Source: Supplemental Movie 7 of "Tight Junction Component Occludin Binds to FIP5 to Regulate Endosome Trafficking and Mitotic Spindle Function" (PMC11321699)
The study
The authors ask what occludin (OCLN), a transmembrane protein known from tight junctions and the plasma membrane, does in mammary epithelial cells. They combine knockout mice, cultured cells, a screen for protein partners and live imaging of mitosis.

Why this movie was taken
FIP5, an adaptor of the vesicle-trafficking protein RAB11, was a candidate partner of OCLN, so the two were filmed together in living cells. The cells are HC11 mouse mammary epithelial cells with normal OCLN, overexpressing two tagged proteins. Single merged panel; colours follow the matching paper figure: green, BFP-OCLN; red, mCherry-FIP5; white/grey, chromosomes (H2B-eGFP knock-in). Centrosomes are not labelled. Spinning-disk confocal time-lapse during mitosis. The printed clock, read as h:min:s, runs from 00:00:00 to 01:21:00; about 28 distinct frames suggest roughly 3 min steps (inferred). No scale bar is visible in the frames supplied.

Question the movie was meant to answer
Where are the OCLN and FIP5 signals in the cell during mitosis, and how do their positions compare over time?

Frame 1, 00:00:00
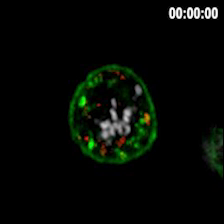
A mammary epithelial cell entering mitosis rounds up, condenses its chromosomes and builds a spindle that must capture every chromosome, and it reorganises its membrane traffic as it does so. OCLN spans the membrane, so it should occupy the plasma membrane and the vesicles that carry it; in neural progenitors it is also found at mitotic centrosomes (PMC6890460). FIP5 links RAB11 to motors on recycling endosomes, which in other cells associate with centrosomes and move along microtubules. If the two proteins are partners, they might share these carriers and travel together toward the spindle poles, which is what this movie can test.

This cell is probably in prometaphase. It is already rounded, and its H2B-marked chromosomes are condensed into separate rods, most of them clustered off-centre with a few straying and one lying close to the cortex, so no metaphase plate has formed. OCLN outlines the whole cell surface and fills internal puncta that are densest in the cytoplasm on one flank, between the chromosome cluster and the cortex. FIP5 is confined to scattered puncta, and it too is richest on that flank, which holds most of the signal where the two proteins coincide; the opposite flank has bright OCLN deposits but almost no FIP5. Even so, only about a quarter of the bright FIP5 signal overlaps bright OCLN, so overlap is partial. Centrosomes are unlabelled, so I cannot yet assign this group to a spindle pole, and overexpression may itself enlarge some of the brightest OCLN deposits.

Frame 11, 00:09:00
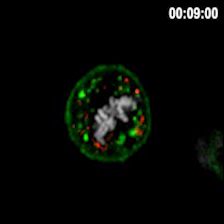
The chromosomes are congressing: kinetochore-microtubule forces and chromokinesins are probably drawing them to the spindle equator. Within 3 min the off-centre cluster becomes an oblique band, which is fuller by 9 min, though arms still project and it is not yet a tight plate. The stray chromosome stays near the cortex through 6 min; by 9 min only a faint trace remains beside the band's end, so it has either joined or left the focal plane.

The band implies a spindle axis across it, with a pole expected on each flank. The flank that was rich in OCLN and FIP5 at the start now faces one of these expected poles, and it still holds most of the shared signal: OCLN puncta gather there into an arc with FIP5 beside or overlapping them at 3 min, then by 9 min resolve into fewer clumps. The opposite flank keeps OCLN but has almost no FIP5, so any polar gathering is one-sided in this plane. The overlap itself fluctuates, high at 3 min, nearly lost at 6 min and partly back at 9 min, so the proteins may share a region more steadily than they share carriers. FIP5 also collects at the band's end, away from any expected pole. The nearly vesicle-free zone flanking the chromosomes is probably spindle, which excludes membranes. OCLN persists around the cortex.

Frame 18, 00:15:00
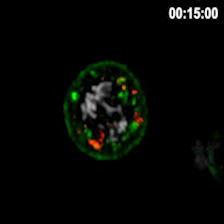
The cell has probably begun anaphase: the chromosomes open at 12 min into a broad array of parallel strands running across the old band, and by 15 min form two unequal masses along that axis. Rod-like arms on the larger mass trail toward the gap, as expected if kinetochores lead poleward once separase has cleaved cohesin. A thin strand still joins the masses, perhaps a chromatin bridge or lagging arms. The smaller mass may be partly out of focus, and a tilted, still unaligned prometaphase ring could look similar, particularly as no tight plate was seen and the cell has neither elongated nor furrowed.

FIP5 consolidates into a larger cluster beside the gap, with OCLN next to it and perhaps slight overlap; a few mixed puncta lie across the cell. Another OCLN-FIP5 pair stays behind the smaller mass, nearer an expected pole. If this is anaphase, the vesicles occupy both equatorial and polar cytoplasm, so shared pole delivery is not yet clear. Cortical OCLN remains continuous.

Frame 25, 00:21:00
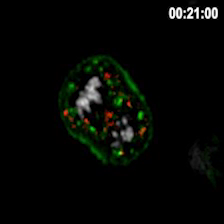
The cell is in anaphase and preparing to divide, which supports the earlier tentative reading. The connecting strand is gone by 18 min, leaving an arm trailing from the larger chromosome mass. By 21 min that arm has drawn in and the mass is more compact, so the strand was more likely lagging arms than a lasting bridge, unless it left the focal plane. The cell elongates along the segregation axis, and its flanks flatten beside the gap, probably as RhoA-driven actomyosin starts tightening the equatorial cortex; no deep furrow exists yet. OCLN thickens along both flanks, perhaps through cortical flow or membrane folding.

The large FIP5 cluster disperses by 18 min into small puncta and short streaks, and by 21 min FIP5 gathers between the chromosome masses, where the central spindle should form. In MDCK cells, FIP5 endosomes travel to the midbody, so this may be early midzone traffic. OCLN mostly lies beside this group; mixed puncta persist near the smaller mass.

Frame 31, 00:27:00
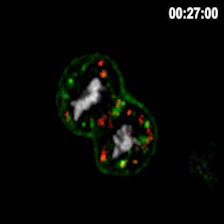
The cell has begun cytokinesis: an actomyosin ring, switched on by RhoA signals from the central spindle, is probably pulling the equatorial membrane inward. The furrow ingresses asymmetrically, cutting into one flank by 24 min and indenting both by 27 min, when the cell is an hourglass with a broad cytoplasmic link. OCLN stays continuous through the furrow and is strongest on the later-ingressing flank, which may reflect folded or compressed membrane.

Both chromosome sets now look more comparable in size, which supports the idea that the smaller one was partly out of focus; its arms are still separate, so it has not visibly decondensed.

FIP5 persists in the midzone as a clump and a short streak along the division axis, possibly on central-spindle microtubules. Beside it, an OCLN cluster near the furrow now partly overlaps FIP5. The OCLN-FIP5 group between the smaller set and the outer cortex, on the same expected polar side that was rich in both proteins before anaphase, gains FIP5 and overlap again. So the polar gathering is long-lived even though its puncta change, and it has no equally clear counterpart in the other daughter. Many puncta remain single-label.

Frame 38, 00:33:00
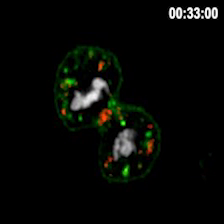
The actomyosin ring has nearly pinched the cell in two, probably compacting the central spindle. Both flanks deepen through 30 min, and by 33 min only a short, narrow neck joins the daughters. OCLN concentrates where the furrow membranes converge, with a dense patch at one edge, consistent with membrane folding, delivery or both.

FIP5 condenses from a loose midzone group into one large clump inside the neck, as expected if carriers collect on bundling microtubules. OCLN borders it with little overlap; beside it, a mixed cluster stretches into a string of puncta leading into the smaller-set daughter and ending in an OCLN-only punctum.

The other daughter now gathers OCLN and FIP5 near its outer cortex too, so both expected poles have groups, still only partly overlapping. One mixed punctum becomes mostly OCLN, suggesting sorting or separation in depth.

The smaller chromosome set merges its arms, as in telophase, while the other's hooked arm reaches toward the furrow without visibly crossing it.

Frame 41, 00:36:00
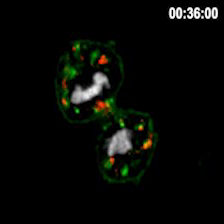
The daughters are finishing ingression and entering telophase. The closing ring has probably left little room for vesicles in the neck, because the large FIP5 clump now sits just inside the larger-set daughter, beside the neck rather than within it. It may have been squeezed out or carried along midzone microtubules. OCLN now flanks it, with mixed signal at its edge, and still lines the converging membranes. The string on the other side shrinks to a short OCLN-rich pair with slight FIP5 overlap.

Overlap rises most in the smaller-set daughter: near its outer cortex, adjacent OCLN and FIP5 become a strongly mixed cluster, and another mixed punctum appears nearby. This fits carriers merging or sharing cargo near the expected pole, though vertical stacking could mimic it. The other daughter's groups remain mostly side by side, and OCLN-only puncta persist.

The smaller chromosome set fuses into a smooth mass, while the other's hooked arm shortens away from the furrow, so it is unlikely to be trapped there.

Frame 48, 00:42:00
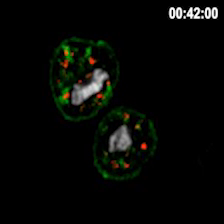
The daughters have probably finished ingression. Their membranes still meet at 39 min, but by 42 min a gap separates two rounded cells, each outlined by OCLN. This need not be abscission, which in other mammalian cells often takes an hour or more after furrowing; a thin midbody bridge could lie outside this plane.

In the larger-set daughter, the former neck clump of FIP5 shrinks to one compact punctum with fainter specks near the new surface, as if carriers disperse, fuse with membrane or leave focus. OCLN forms a thick band along that division-facing flank, with FIP5 beside it and at its tip. In the sister, FIP5 appears with OCLN just inside the new surface.

The strongly mixed cluster near the sister's outer cortex becomes FIP5-rich with OCLN beside it, then a nearly pure FIP5 punctum, so the overlap I stressed at 36 min was transient or due to stacking. Chromosomes remain compact, with the hooked arm now nearly absorbed.

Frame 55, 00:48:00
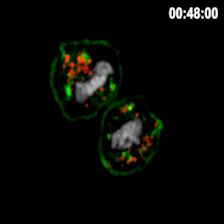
The daughters are leaving mitosis and probably rebuilding an interphase-like recycling compartment. In the larger-set daughter, scattered FIP5 puncta on the chromosomes' outer side form short strings by 45 min, then crowd into a single large cluster by 48 min, with roughly twice the polar-side FIP5 signal of 42 min. This is the expected pole side, so dynein may be drawing endosomes toward an unlabelled centrosome. OCLN overlaps FIP5 at the cluster's edge, but most of the cluster is FIP5-rich and a bright OCLN deposit lies apart, so convergence remains partial.

On its division-facing side, FIP5 briefly strengthens at 45 min, then fades to specks as the OCLN band shrinks to a compact patch. In the sister, the large FIP5 punctum breaks into a trail of small puncta with some OCLN, while smaller puncta elsewhere on its outer side become a bright FIP5 clump bordered by OCLN at 45 min and a mixed group by 48 min. The sister is therefore gathering polar carriers too, but into separate pieces. An OCLN-FIP5 pair persists near its new surface.

The chromatin broadens and looks less dense in both daughters, most in the sister, perhaps starting to decondense. Both cells become more angular and their membranes touch again, so the 42 min gap was not lasting separation; abscission remains unresolved.

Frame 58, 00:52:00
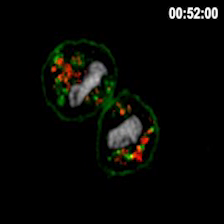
Both daughters now hold an OCLN-FIP5 vesicle group on the outer, expected pole side of their chromatin, which strengthens the idea that a recycling compartment is reforming there. In the sister, the FIP5 trail consolidates into larger, brighter clumps in an arc between chromatin and cortex, with OCLN puncta interspersed and a small overlap at one junction. This would fit dynein-driven clustering and fusion of carriers. In the other daughter, the cluster persists but loosens toward the cortex, and its OCLN deposit dims and breaks up. The partners therefore share a region while mostly marking adjacent membranes.

At the contact between daughters, OCLN forms a thicker, brighter patch, perhaps from membrane apposition, local delivery or early junction building. FIP5 puncta flank it on both sides, but the sister's bright OCLN partner there has gone, possibly delivered or out of focus. No midbody is identifiable.

The sister's chromatin fills its gaps and smooths, consistent with nuclear reassembly. The cells' outlines round again, so their angular shape was transient.

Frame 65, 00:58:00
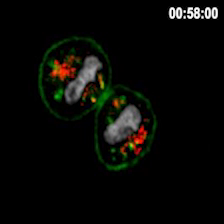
Both daughters are tightening their recycling compartments on the expected pole side. In the larger-set daughter, the loosened FIP5 cluster first grows and spreads at 55 min, then draws into one compact rosette by 58 min, with OCLN overlapping mainly its cortical edge and an OCLN-rich deposit still apart. In the sister, the FIP5 arc first scatters at 55 min, then regathers by 58 min beside a deepening notch in the chromatin, with one mixed spot persisting inside the group. Reforming nuclei are often indented next to the centrosome, so the notch supports dynein-driven clustering there, though the centrosome remains unseen.

Overlap grows more clearly on the division-facing side. OCLN patches in the larger-set daughter give way to an elongated OCLN-FIP5 structure and a mixed punctum near the contact, perhaps tubular carriers or aligned vesicles. OCLN also reappears beside the sister's FIP5 there. OCLN extends along the daughters' interface, consistent with a broadening contact and possible local delivery, but no fusion is resolved.

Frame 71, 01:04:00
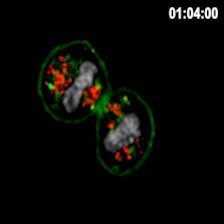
The daughters are probably shifting part of their recycling traffic toward the division site. In the larger-set daughter, small FIP5 specks between chromatin and contact build by 01:04 into a large cluster, with mixed OCLN-FIP5 spots at its two ends; the elongated mixed structure has shortened into one of these. In the sister, FIP5 forms a chain from near the contact toward the chromatin. In other mammalian cells, RAB11-FIP endosomes move from centrosomes to the midbody in late telophase, and FIP5 carriers in MDCK cells help found the apical lumen there.

Polar groups change too: the larger-set daughter's cluster compacts at 01:01, then opens into branches, while the sister's splits and shrinks to a few puncta. This fits redistribution, but no carrier is seen crossing, and movement in depth could contribute.

The sister's chromatin notch largely fills, so it is weaker evidence for a centrosome. OCLN at the contact becomes shorter and thicker, so the broadening I suggested did not continue.

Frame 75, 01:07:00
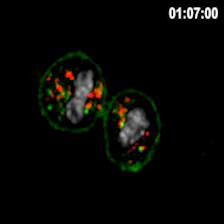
The daughters' recycling carriers are dispersing into smaller groups, and OCLN and FIP5 now overlap more within them. In the larger-set daughter, the branched polar FIP5 cluster thins to separate puncta, several mixed with OCLN, and loses almost half its FIP5 signal. Its division-facing cluster also breaks up but keeps most of its FIP5: one part lies against the chromatin, while a mixed, elongated part hugs the membrane beside the contact, perhaps carriers docking there. The division-facing side thus comes to hold about half of this daughter's FIP5, and nearly three-quarters of the sister's, which supports a shift toward the division site. Total FIP5 in the plane falls and the cells move and turn in this step, however, so loss of polar carriers from focus fits as well.

In the sister, the FIP5 chain lies along the chromatin's division-facing side and ends in a strongly mixed spot. Its polar group is reduced to a line of specks, possibly on a microtubule, and one OCLN-FIP5 pair.

OCLN at the contact shrinks to a thin line, so the thick patch was not a stable junction in this plane. OCLN instead thickens at the sister's outer cortex, through membrane folding or local delivery, with little FIP5 there.

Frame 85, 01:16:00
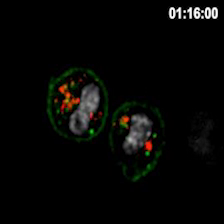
The daughters lose most of their division-facing carriers, which leaves the larger-set daughter's polar group dominant again. In that daughter, the division-facing FIP5 cluster is mostly gone by 01:10, leaving specks and an OCLN-only punctum. Its polar puncta form a branched, FIP5-rich group with some OCLN overlap, reaching the chromatin's waist by 01:16. Dynein clustering near an unseen centrosome could shape this group, but its FIP5 signal dips at 01:13 and ends little changed, and no carriers are seen crossing between sides, so return of the division-side carriers to the pole is not shown.

The sister differs: its division-facing chain shrinks into a partly mixed clump that still holds a large part of its FIP5. On its polar side, a strongly mixed spot at 01:10 gives way to adjacent OCLN and FIP5, then a large FIP5 clump with OCLN puncta beside it. Overlap is again short-lived, consistent with brief sharing and sorting, or stacking in depth.

The daughters' contact opens by 01:10 and stays open, but a bridge outside this plane remains possible. The larger-set daughter bears an OCLN-lined protrusion on its outer cortex at 01:10 that is gone by 01:16, perhaps a retraction fibre or short-lived filopodium. The sister's OCLN-rich outer end tapers, perhaps as it begins to spread. A neighbouring cell's chromatin, lost from view earlier, returns faintly, so the focal depth has probably shifted, which could also remove carriers from view.

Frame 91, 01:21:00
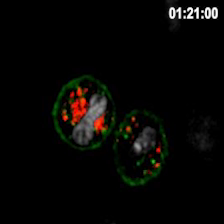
The daughters now organise their recycling carriers differently. In the larger-set daughter, FIP5 builds on both sides of the chromatin's waist: the polar group doubles into a dense mass, while division-facing specks become a clump by 01:19 and a large cluster by 01:21. Carriers may be collecting around the nucleus as a whole, or more of them may have entered focus. The waist narrows slightly, but only back to the width it has had since the chromosomes compacted in cytokinesis, so these clusters probably settle into an existing hollow and did not create it. OCLN mostly borders both masses, and its division-facing punctum disappears as mixed signal appears at the nearby cluster's edge, perhaps by joining it.

The sister's FIP5 instead breaks up. Its division-facing clump elongates along the chromatin, then scatters; its polar clump becomes mixed, then separates into puncta near the cortex. Its chromatin also shrinks to less than half its 01:16 area in this plane, so a depth shift probably contributes. Its tapered end rounds again, so spreading is unsupported.

Across the movie, OCLN keeps outlining the cortex and repeatedly shares polar and division-side regions with FIP5. Their shared group beside one expected pole lasted from prometaphase into cytokinesis, but individual overlaps were partial and changeable, without proving binding or pole delivery.

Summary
A dividing epithelial cell separates its chromosomes with a spindle, cleaves itself with an actomyosin ring, and must share its recycling endosomes between the daughters. Here chromosomes congressed from a probable prometaphase (0–9 min), separated in anaphase (about 12–21 min) and compacted in telophase. A furrow indented both flanks by 27 min and left a narrow neck by 33 min. The daughters looked separate at 42 min, touched again by 48 min and had parted by 01:10; abscission was never resolved.

OCLN outlined the cell surface throughout, including the furrow, and also marked internal puncta; its cortical signal halved by 30 min, perhaps through bleaching. FIP5 was confined to puncta. From 0 to 33 min both proteins were concentrated beside one expected pole, while the opposite side had little FIP5 until about 27 min. FIP5 also entered the midzone from 21 min and filled the neck at 33 min. In-plane FIP5 then rose about threefold between 42 and 61 min as large clusters built beside the re-forming nuclei, first on the expected pole side and, by 01:04, also facing the division site. These clusters repeatedly dispersed and regathered, probably through microtubule motors, although focal changes may contribute. By 01:21 they were dense in one daughter and scattered in the other.

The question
The movie answers this partly. OCLN occupies the plasma membrane plus internal puncta, whereas FIP5 occupies cytoplasmic puncta and clusters. They share neighbourhoods: one expected polar region from prometaphase into cytokinesis, the midzone at 27 min, and both sides of the chromatin at 01:04. Overlap usually covers a minority of the FIP5 signal, but it often exceeds what random placement would give, most clearly at 27–48 min and from 01:07; it is near chance at 6, 18, 52 and 64 min, and the late clusters are FIP5-rich with OCLN mostly at their edges. The result fits partial, changing sharing of carriers with a one-sided polar bias. With centrosomes unlabelled, the movie cannot establish accumulation at spindle poles. Other evidence makes it plausible: in Supplemental Movies 5 and 6 of the same paper, OCLN deposits lie against the edge of the spindle, in Movie 5 arriving in under a second, and in neural progenitors OCLN is found at mitotic centrosomes (PMC6890460). Transport that fast would be missed at 3 min steps. One cell, in one plane, with both proteins overexpressed and no OCLN-loss comparison, cannot show binding or that OCLN positions FIP5.

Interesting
First, the FIP5 imbalance between daughters reverses: the smaller-set daughter has the more prominent polar group at 27 min, the two are nearly equal at 52 min, and its sister has about twice as much at 01:04 and far more at 01:21. The daughters may inherit unequal polar pools and rebuild recycling compartments at different rates; in other cells the older centrosome holds more RAB11 endosomes (PMC8933627). I am confident of the in-plane difference, not of its cause, especially at 01:21, when the smaller-set daughter's chromatin is leaving the plane. Whole-volume imaging with a mother-centriole marker would test it.

Second, FIP5 flanks the narrow waist of dumbbell-shaped chromatin at 01:21. The waist was already present, at about the same width, by 24–33 min, before the large clusters formed at 48 min, so the clusters probably did not indent the nucleus; carriers or microtubules may settle into a hollow left by the anaphase chromosome mass and perhaps keep it open. The order of events is clear, the maintenance idea speculative. Labelling lamin, microtubules and centrosomes, then acutely inhibiting dynein, could separate these.

Third, a thick OCLN patch between the daughters at 01:04, flanked by FIP5 clusters, thins by 01:07. It could be folded membrane, a bridge remnant or a transient delivery site. The patch is clear; its identity is uncertain. Volume imaging with midbody and ZO-1 markers, plus photobleaching OCLN there, would help.

